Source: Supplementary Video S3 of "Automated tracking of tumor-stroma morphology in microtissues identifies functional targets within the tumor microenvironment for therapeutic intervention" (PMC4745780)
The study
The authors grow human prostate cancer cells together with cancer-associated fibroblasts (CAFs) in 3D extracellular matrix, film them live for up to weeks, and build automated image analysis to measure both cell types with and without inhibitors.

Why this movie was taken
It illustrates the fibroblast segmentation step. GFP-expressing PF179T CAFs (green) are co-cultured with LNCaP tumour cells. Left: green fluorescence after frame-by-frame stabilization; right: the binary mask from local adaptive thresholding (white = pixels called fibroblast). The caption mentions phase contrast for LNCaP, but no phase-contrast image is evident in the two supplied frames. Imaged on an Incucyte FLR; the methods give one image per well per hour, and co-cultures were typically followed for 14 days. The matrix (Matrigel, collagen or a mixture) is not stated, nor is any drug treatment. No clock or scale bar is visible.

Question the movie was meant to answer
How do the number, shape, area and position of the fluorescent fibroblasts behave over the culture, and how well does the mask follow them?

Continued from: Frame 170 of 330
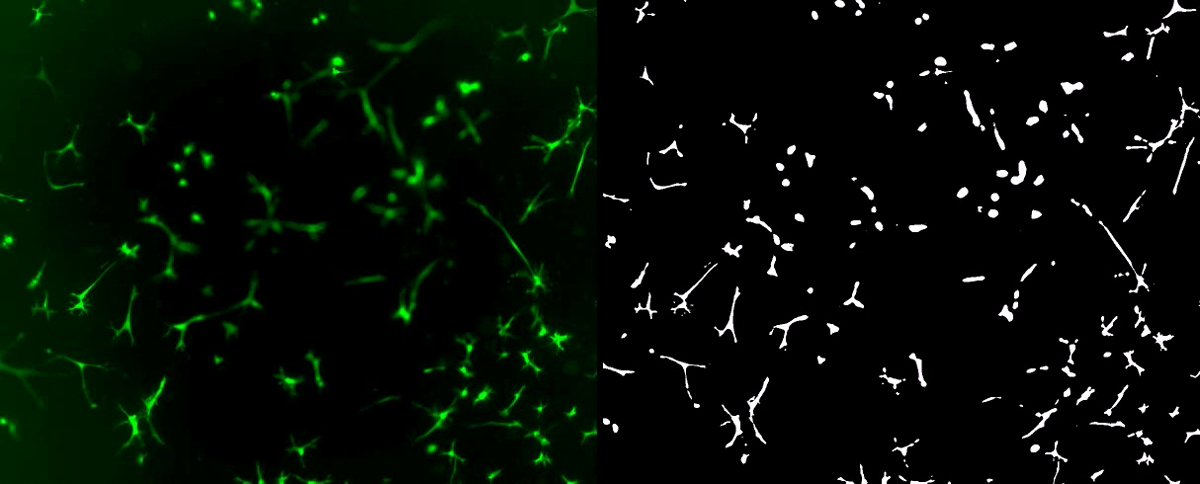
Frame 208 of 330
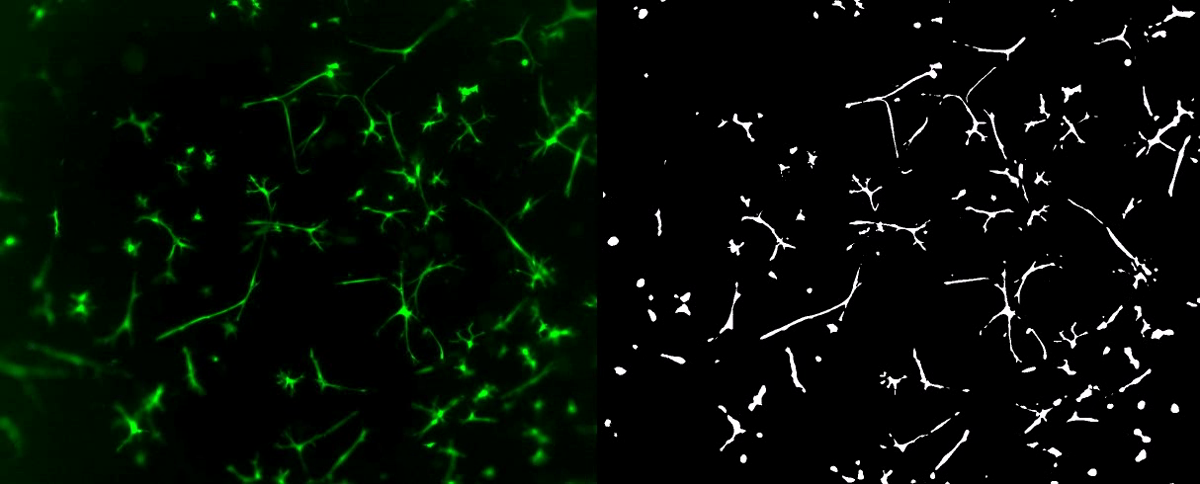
The fibroblasts are still trading contacts while extending long processes, and at least one moves its body. Left of centre, the forked cell builds a long process toward its lower-left neighbour by frames 183–189, meeting or overlapping it by 195. The neighbour reaches downward, separates by 202 and is a rod farther below by 208. Mesenchymal-type migration fits best, with front adhesions anchoring while actomyosin frees and pulls up the rear; crossing at different depths is also possible.

The straight left-hand link I called persistent holds until 189 but is gone by 195. It stays absent at 202, when the centre blurs again, so retraction is likely, not just defocus. The right-hand diagonal arm persists throughout; in the phase-contrast movie of this same field its cell body lies against a small LNCaP cluster.

The tumour cells also begin to show: faint round patches brighten between about frames 180 and 208 where phase contrast places LNCaP organoids, from weak autofluorescence or scattered light.

At 195 and 208 focus favours the centre, revealing finely branched stars and an upper T-shaped cell, whose leftward arm was already lengthening by 189. Some compact bodies beside the central-right cluster now look well spread. The mask recovers these branches but reduces lower-right cells to blobs, so its gains and losses partly follow depth.

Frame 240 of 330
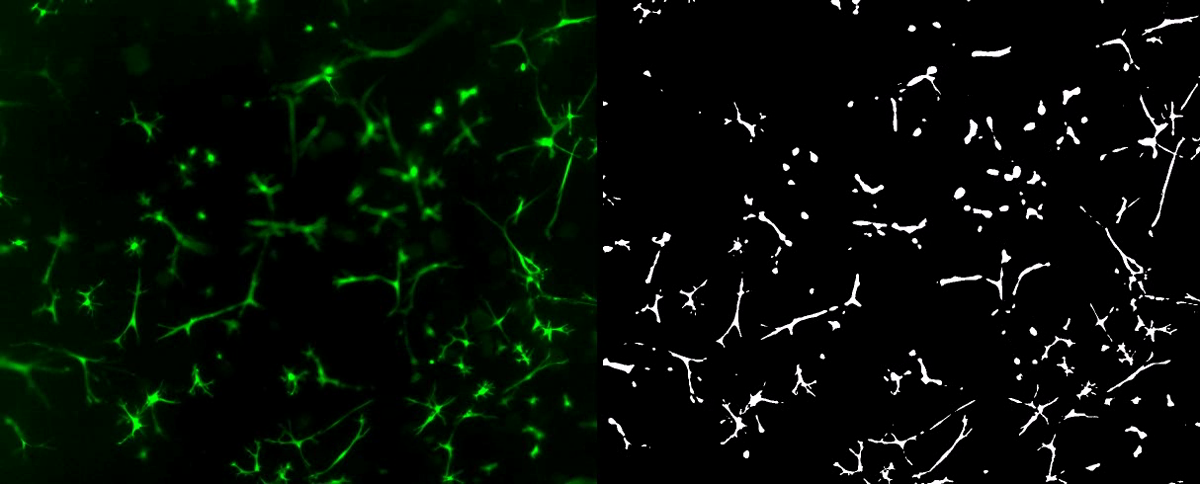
The fibroblasts keep extending while some lose their polarity. The left-of-centre rod I thought was migrating shortens by frames 213–219 into a compact, spiky body and then barely travels. It has probably lost its dominant front, as competing actin-rich protrusions form around it. Its long-process neighbour keeps its reach, sprouting a side branch near the tip by 219 that persists, so new protrusions can arise along an anchored arm.

Elsewhere, the lower-left pair's upper member compacts around 224–229, then sends out an arm by 235. On the right, the spindle below the branched hub lengthens progressively. Left of the central cross-shaped cell, the separate process meets or overlaps that cell by about 229, perhaps along a shared matrix fibre.

At 240 focus favours the edges, revealing forked left-hand cells and well-spread lower-right stars, while central cells blur. The mask gains edge branches but breaks the centre into ovals, so its changing count shows neither proliferation nor retraction.

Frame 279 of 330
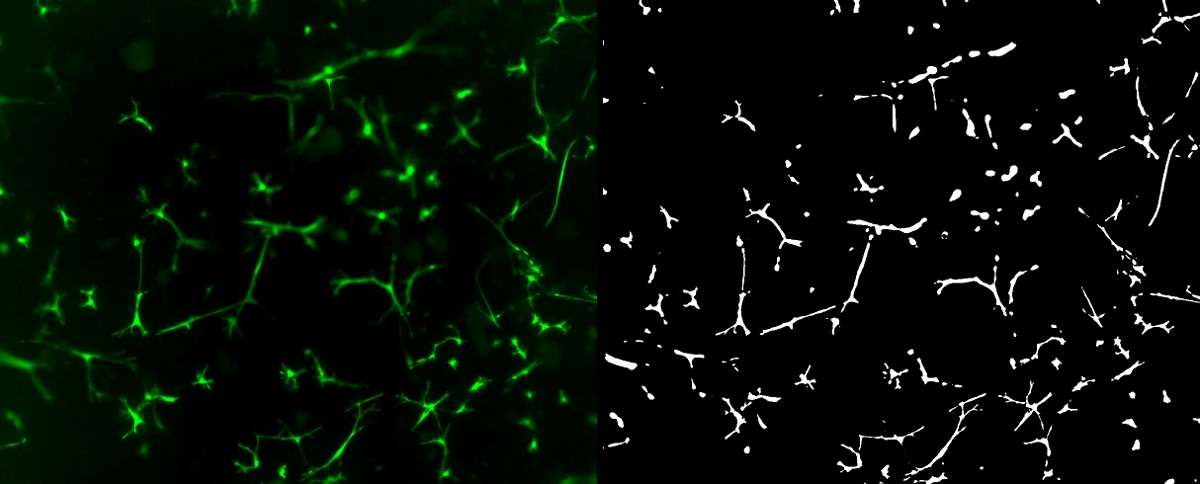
The fibroblasts are strengthening some long-range links, wrapping tumour cells and, elsewhere, compacting. Left of centre, the forked cell's faint upward arm thickens until it visibly meets or overlaps the central branched cell from about frame 253, and still does at 279. The left vertical spindle reaches up to its star-shaped neighbour's position by 266, where only a small tip remains. Higher up, the T-shaped cell's leftward arm keeps lengthening. Probably actin-driven tips find firm matrix sites, and contractile tension then keeps the arms straight.

At the base of the right-hand diagonal arm, the solid cell body opens into a mesh by about 266. Phase contrast of the same field shows a growing LNCaP cluster filling it, so this fibroblast is probably being draped or stretched over the tumour cells.

Retraction runs alongside. The central cross-shaped cell's upper arm, which reaches the edge of an LNCaP organoid by 253, dims and appears to shorten by 266, partly because focus leaves the centre. The star beside the right-edge hub dwindles to fragments, and a left-edge rod shortens into a small body. The compact upper-left bodies become fewer by 273; death, merging or movement out of focus are all possible.

The mask joins the new central link but returns the central-right group to ovals.

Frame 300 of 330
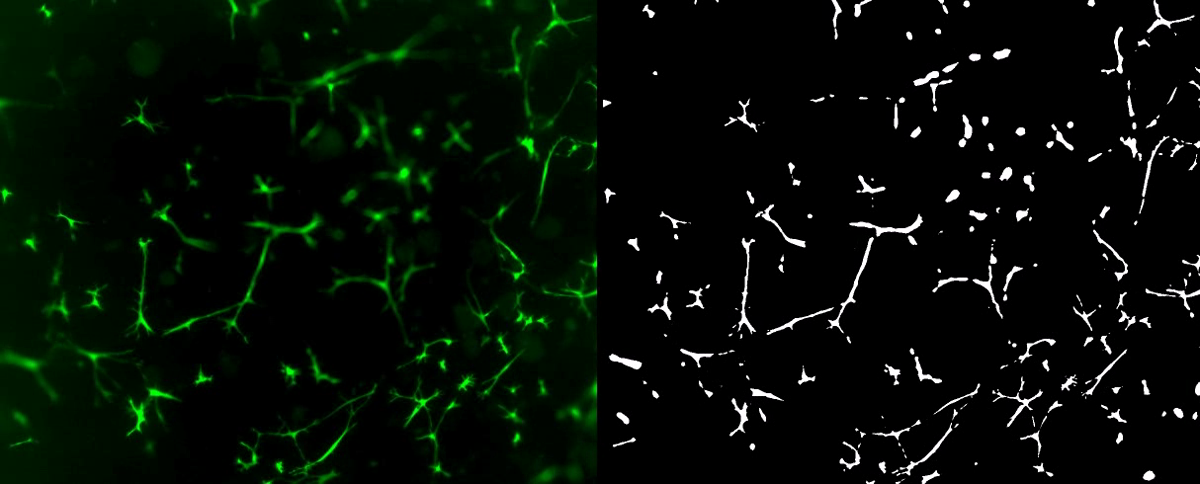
The fibroblasts are still polarising and exploring late in culture, mostly by reshaping arms while bodies stay put. The small left-hand cell, compact and forked until about frame 293, draws out opposed thin arms by 300, and its upper neighbour multiplies its fine branches over the last few images. Both fit renewed actin-driven probing by already attached cells. On the right edge, a compact upper cell elongates by 297, beside an LNCaP organoid seen in phase contrast of the same field. The long spindle nearby keeps its length, its upper end meeting a curved neighbouring process in projection, so it is probably firmly anchored.

Established arms mostly persist. The left branched cell keeps its downward arm as a dim strand with a brighter tip, and its outer arm stays too. The central long link and the left vertical spindle also hold, suggesting firm anchorage.

Central-right cells remain blurred by depth. The mask captures the new left-hand arms but breaks the upper-right chain and the T-shaped cell's arm into pieces. It also drops the dim middle of the left branched cell's downward arm, leaving the tip as a separate object, which is not retraction.

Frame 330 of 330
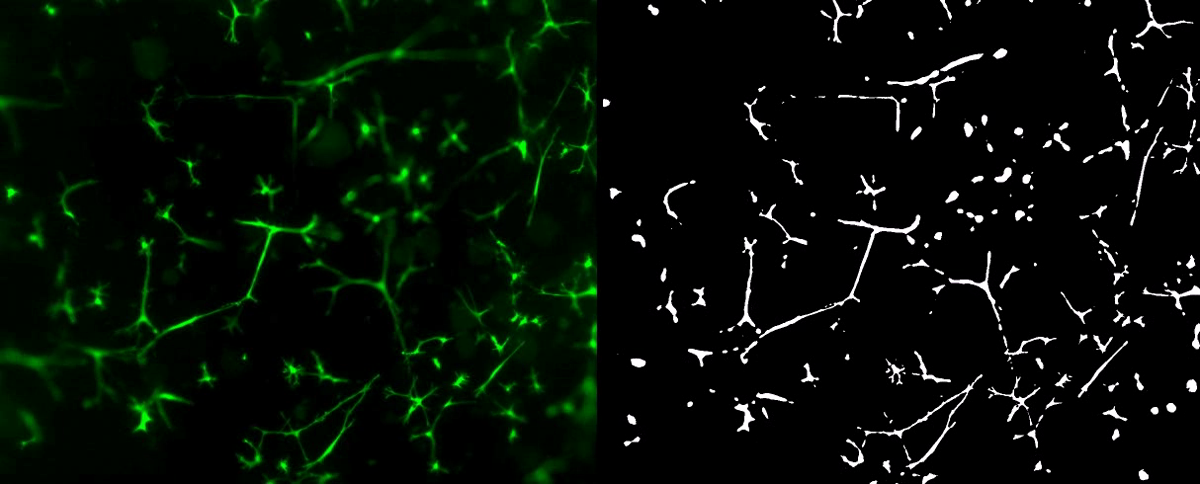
The fibroblasts end the movie still exploring and pulling on long, anchored arms. Left of centre, the forked cell's junction shifts up toward the central branched cell as its opposite process extends below the vertical spindle, approaching the left branched cell by 325. A small body beneath the junction extends a tail at about 305, loses it by 310–315 and is left apart as a dim star, probably another cell. Actomyosin tension probably tautens the chain while actin drives the favoured tip.

The central cross-shaped cell is now strongly polarised: its lower arm reaches a curved neighbour by about 308–311 while its upper arm again reaches an LNCaP organoid seen in phase contrast of the same field. The small left-hand cell lengthens into an arc by 320, and the upper-left star becomes bent and elongated by 330.

On the right, the fibroblast at the base of the old diagonal arm breaks into bright patches by 305. Phase contrast shows these lying along an intact two-lobed LNCaP cluster, so it is probably draped thinly over the growing tumour cells; fragmentation by death is possible but not needed.

The mask follows the lengthened left process but leaves blurred central-right cells as ovals. It captures remodelling in focused cells better than true number or area, since depth and draping split cells.

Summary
PF179T fibroblasts go from isolated round bodies to a sparse web of long, branched cells over about 330 hours, if every hourly image was kept. They stay mostly round for about 12 hours, then spread unevenly, with many spindle-shaped or branched by 66 hours. Meanwhile, cells all around the periphery drift inward, a movement that slows by about 80 hours. From then on, most bodies stay roughly anchored while their arms extend, fork and retract; few appear to migrate. Other fibroblasts in collagen behave alike, pulling on the matrix by extending and retracting protrusions on the spot (PMC2764386). After about 180 hours, longer processes meet or overlap neighbours, and one central link lasts from about frame 253 to the end. The likely machinery, known from other fibroblasts, is integrin adhesion, actin-driven protrusion and actomyosin pulling; none of it is labelled here. The paper's phase-contrast movies show this same field, apparently the Matrigel/collagen mixture: LNCaP cells grow from single cells into organoids, and some fibroblasts reach or drape over them. Sudden mass rounding, as at frame 81, was defocus.

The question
The movie answers this partly. Shape is clearest: fibroblasts are round at frame 1, branched by 108 and long-armed at 208 and 330. Position is fairly clear: early inward convergence, then mainly local remodelling. Mask area rises about fourfold, mostly as cells spread, but blur inflates bodies and hides arms: at frame 81 alone, area jumps about 20% while objects fall from 138 to 109. Number remains unresolved. Mask objects rise from 86 to nearly 200, but I saw no clear division and objects split, merge or change depth. The mask follows sharp cells well, including long arms at 208. It turns blurred cells into ovals at 81, breaks the central-right group at 108 and 330, and cuts thin arms into dashes. Object count is therefore not cell count.

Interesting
First, fibroblasts and tumour cells drift inward together, by about 7% in the first 35 hours and about 10% by 80. In the paper's apparent Matrigel-only movie a similar drift occurs although fibroblasts stay round, whereas the apparent collagen-only field, where they elongate quickly, barely moves. Long arms are thus not needed, and gel settling or traction by round cells could both explain it. I am confident of the drift but not its cause. Embedded beads, a cell-free gel and a myosin inhibitor such as blebbistatin would separate these. The same comparison suggests that collagen fibres permit arm growth.

Second, some straight links persist for days while nearby arms turn over within hours. Tension may align and stiffen matrix between cells, stabilising those arms. Persistence is fairly certain; true contact and matrix alignment are not. Confocal stacks with two-colour fibroblasts and reflection imaging of matrix fibres, plus laser cutting to test for recoil, would help.

Third, the faint round patches that brighten after about frame 180 are LNCaP organoids: they coincide with organoids in phase contrast. At the right edge, one fibroblast opens into a mesh and then patches as a tumour cluster grows within its outline. In another system, compression from tumour growth under confinement makes fibroblasts spread over cancer cells (PMC10869726); whether that happens here is a guess. Overlap is certain, but wrapping needs confocal stacks with labelled LNCaP cells, and a growth-arrested tumour control would test the cause.

